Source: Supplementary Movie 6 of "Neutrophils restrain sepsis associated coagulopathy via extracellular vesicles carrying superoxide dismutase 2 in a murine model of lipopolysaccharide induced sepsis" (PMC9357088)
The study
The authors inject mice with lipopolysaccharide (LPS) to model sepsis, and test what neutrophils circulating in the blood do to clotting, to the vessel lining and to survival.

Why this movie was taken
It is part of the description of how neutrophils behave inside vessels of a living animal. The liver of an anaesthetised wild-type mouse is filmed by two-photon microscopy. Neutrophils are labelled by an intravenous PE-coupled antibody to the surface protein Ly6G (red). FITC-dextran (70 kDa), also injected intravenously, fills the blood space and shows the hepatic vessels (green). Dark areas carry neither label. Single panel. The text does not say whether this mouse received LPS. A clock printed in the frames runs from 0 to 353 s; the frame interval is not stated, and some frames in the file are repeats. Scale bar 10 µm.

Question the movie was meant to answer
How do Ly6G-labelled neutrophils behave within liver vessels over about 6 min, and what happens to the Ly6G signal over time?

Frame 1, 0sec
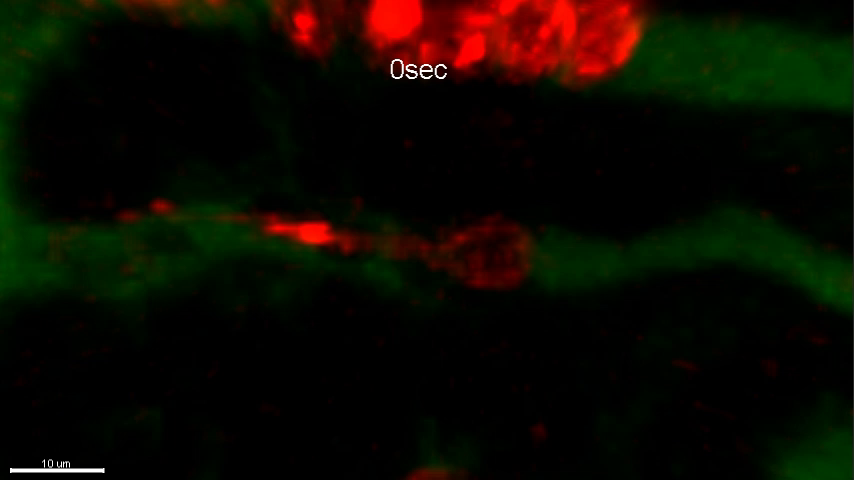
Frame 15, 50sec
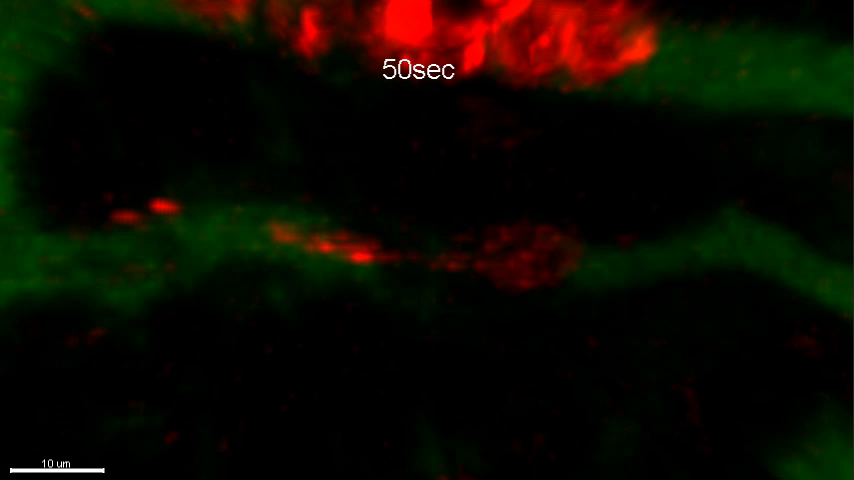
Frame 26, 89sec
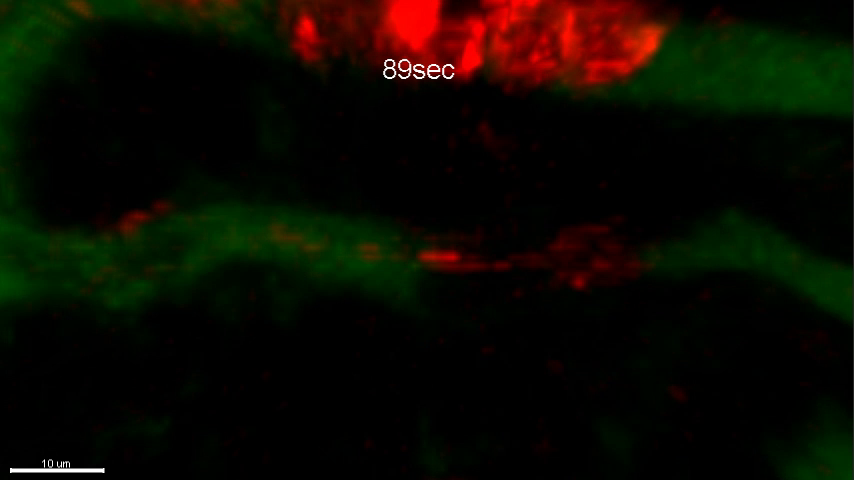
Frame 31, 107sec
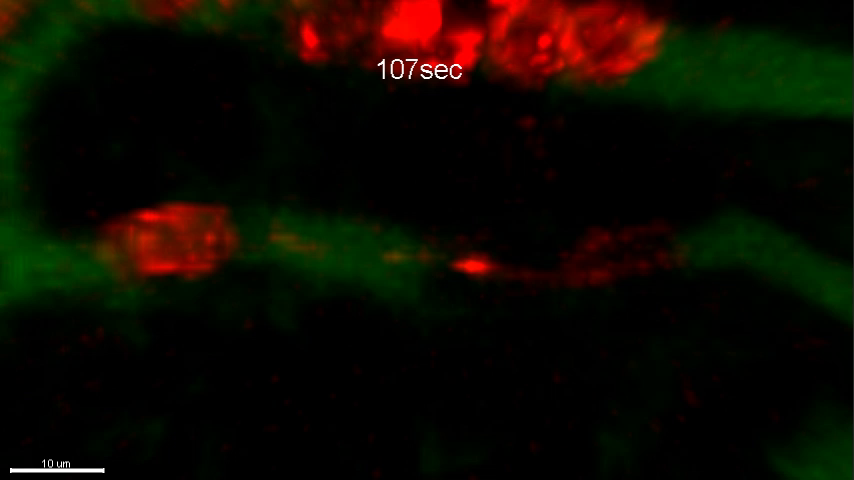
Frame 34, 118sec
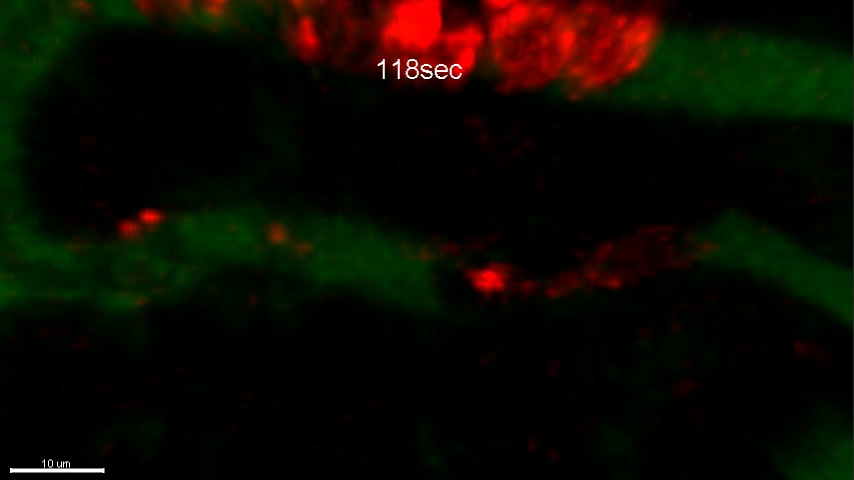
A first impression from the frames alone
One neutrophil draws out a Ly6G-rich strand about 35-40 µm long, which breaks at separate points and leaves two groups of beads behind. At 0 s a thin strand joins the body, the bright clump and the far beads at the sinusoid corner. By 29-50 s the far strand is gone and its beads stay put. By 89 s the clump has also broken up, leaving faint beads near its starting position while the brightest part moves on with the cell. Both deposits therefore appear to come from one cell and one continuous tail. Serial breakage of a tether under tension (established for retraction fibres and migrasomes) would give discrete fragments of different sizes instead of a uniform smear. That the pieces are sealed vesicles is inference.

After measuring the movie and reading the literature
Crawling neutrophil's tail thins out, leaving a bead
In a living mouse liver, the one white blood cell that could be followed with its tail left a small bead behind in the vessel, while a faint thread from its tail to some older spots shrank away within about a minute without visibly breaking into pieces.

A neutrophil crawls along a liver sinusoid, dragging a long Ly6G-bright tail. The first reader saw a strand linking this tail to beads at a vessel corner, then breakage at separate points leaving two groups of beads.

What fails comes first. Only one cell is available. Only one of the two bead sites can be tied to it, because the corner beads are already there when filming starts. No breakage into pieces along the strand is seen, and tests for sealed vesicles, tension or hidden connections cannot be run on a single plane sampled every 9.5 seconds.

The strand itself is real. In the first image it measures 30 grey levels where control strips average 0.5 and never exceed 8.6. It is continuous to the corner in two images. After that its free end moves steadily towards the clump, and it is gone by about a minute, while the corner beads remain visible. This looks like parting near the corner followed by shortening or thinning, more than serial fragmentation. Departure from the focal plane remains possible: total red in the cell and tail falls 45%, much more than the deposit can hold.

At the middle site the evidence is better. The clump drains as the bright tail moves on, and a bead stays behind, fixed to within about 0.3 µm after correction for tissue drift and still present in the last frame. This bead was very probably left by this cell.

The corner beads may be mixed in origin. Two later neutrophils cover the same spot, and its signal about doubles after the second leaves. Nearby lumen also brightens and the vessel dye dims, so haze, a cell remnant or a focus change could explain it.

Movie 7 shows one larger deposit losing its link to one cell, without a strand or serial breakage.

The source paper reports the main event. Its text says neutrophils leave Ly6G-positive vesicles behind, and Figure 5b shows this very cell with the middle bead marked. The crop omits the corner beads and most of the strand, and no passage found discusses them. Neutrophil migrasomes with retraction fibres are described in the same organ with the same label, and tethers that break or retract are reviewed elsewhere.

I judge the observation partly confirmed and the interpretation partly supported. One cell leaving one bead is shown. Serial breakage under tension is unlikely on these images. The biology is already known; what remains is the time course of one receding strand.

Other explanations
(1) Corner beads are older or from several cells. FOR: present at frame 1; two later neutrophils cover the same spot; its signal is 589±204 (n=10 images) before them, 738±167 (n=14) between, 1403±192 (n=5) after. AGAINST: the strand runs continuously to them in 2 images; the rise may be haze, cell remnant or focus, since the lumen just below also rises (74 to 187) and vessel green dims (42.8 to 27.4). Likelihood 0.5.
(2) The strand retracted, thinned below detection or left the plane, with no break into pieces. FOR: steady recession of its end and graded fade; 45% loss of total red. AGAINST: corner beads stay in view. Likelihood 0.65; this is compatible with a single parting at the corner.
(3) Antibody-driven capping by PE anti-Ly6G makes or exaggerates the bright tail. No independent membrane label; untested here, 0.3 as a contributor.
(4) Scan-line or compression artefact for the strand. Same rows elsewhere are 1.4 against 30.2, and it recurs in 3 independent images. Rejected, below 0.03.

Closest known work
Nearest: PMC11251984 (opened by passages): PE anti-Ly6G imaging of mouse liver, neutrophil-derived migrasomes, most isolated ones with retraction fibres, reduced by Tspan9 loss. Same organ, label and class of event. What is left as new is only descriptive: the time course of one strand receding.
PMC8230032 (opened by passages): review; tethers break at the anchor or anywhere along their length, leaving pieces (ENDS) in vivo; even long tethers can retract. Rolling cells, not a crawler.
PMC10897202 (opened by passages): real-time EV release by crawling, polarised neutrophils in liver sinusoids. No strand analysis in passages read.
PMC7806483 (opened by passages): elongated uropods detach as trails, in vitro.
PMC10431918 (opened by passages): uropod elongation and delayed detachment during extravasation.
PMC9950420 (abstract only): migrasomes form by local swelling of retraction fibres, so beads need no breakage.

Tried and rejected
Whole-field phase correlation gave near-zero drift, probably locked on the printed clock; replaced by text-free vessel regions. First kymograph window missed the corner beads, redone. Mass balance of tail against deposit abandoned: 45% total loss and saturation. Scan-line artefact rejected. Dark-gap length between middle bead and moving tail fluctuates (1.2 to over 8 µm), so it does not prove disconnection. Late rise in the strand box is other neutrophils or nearby signal. Focus controls for the corner spot were mixed: edge sharpness of the upper vessel held (2.78 to 2.91) but sinusoid green fell. Original ENDS paper not returned by the search.

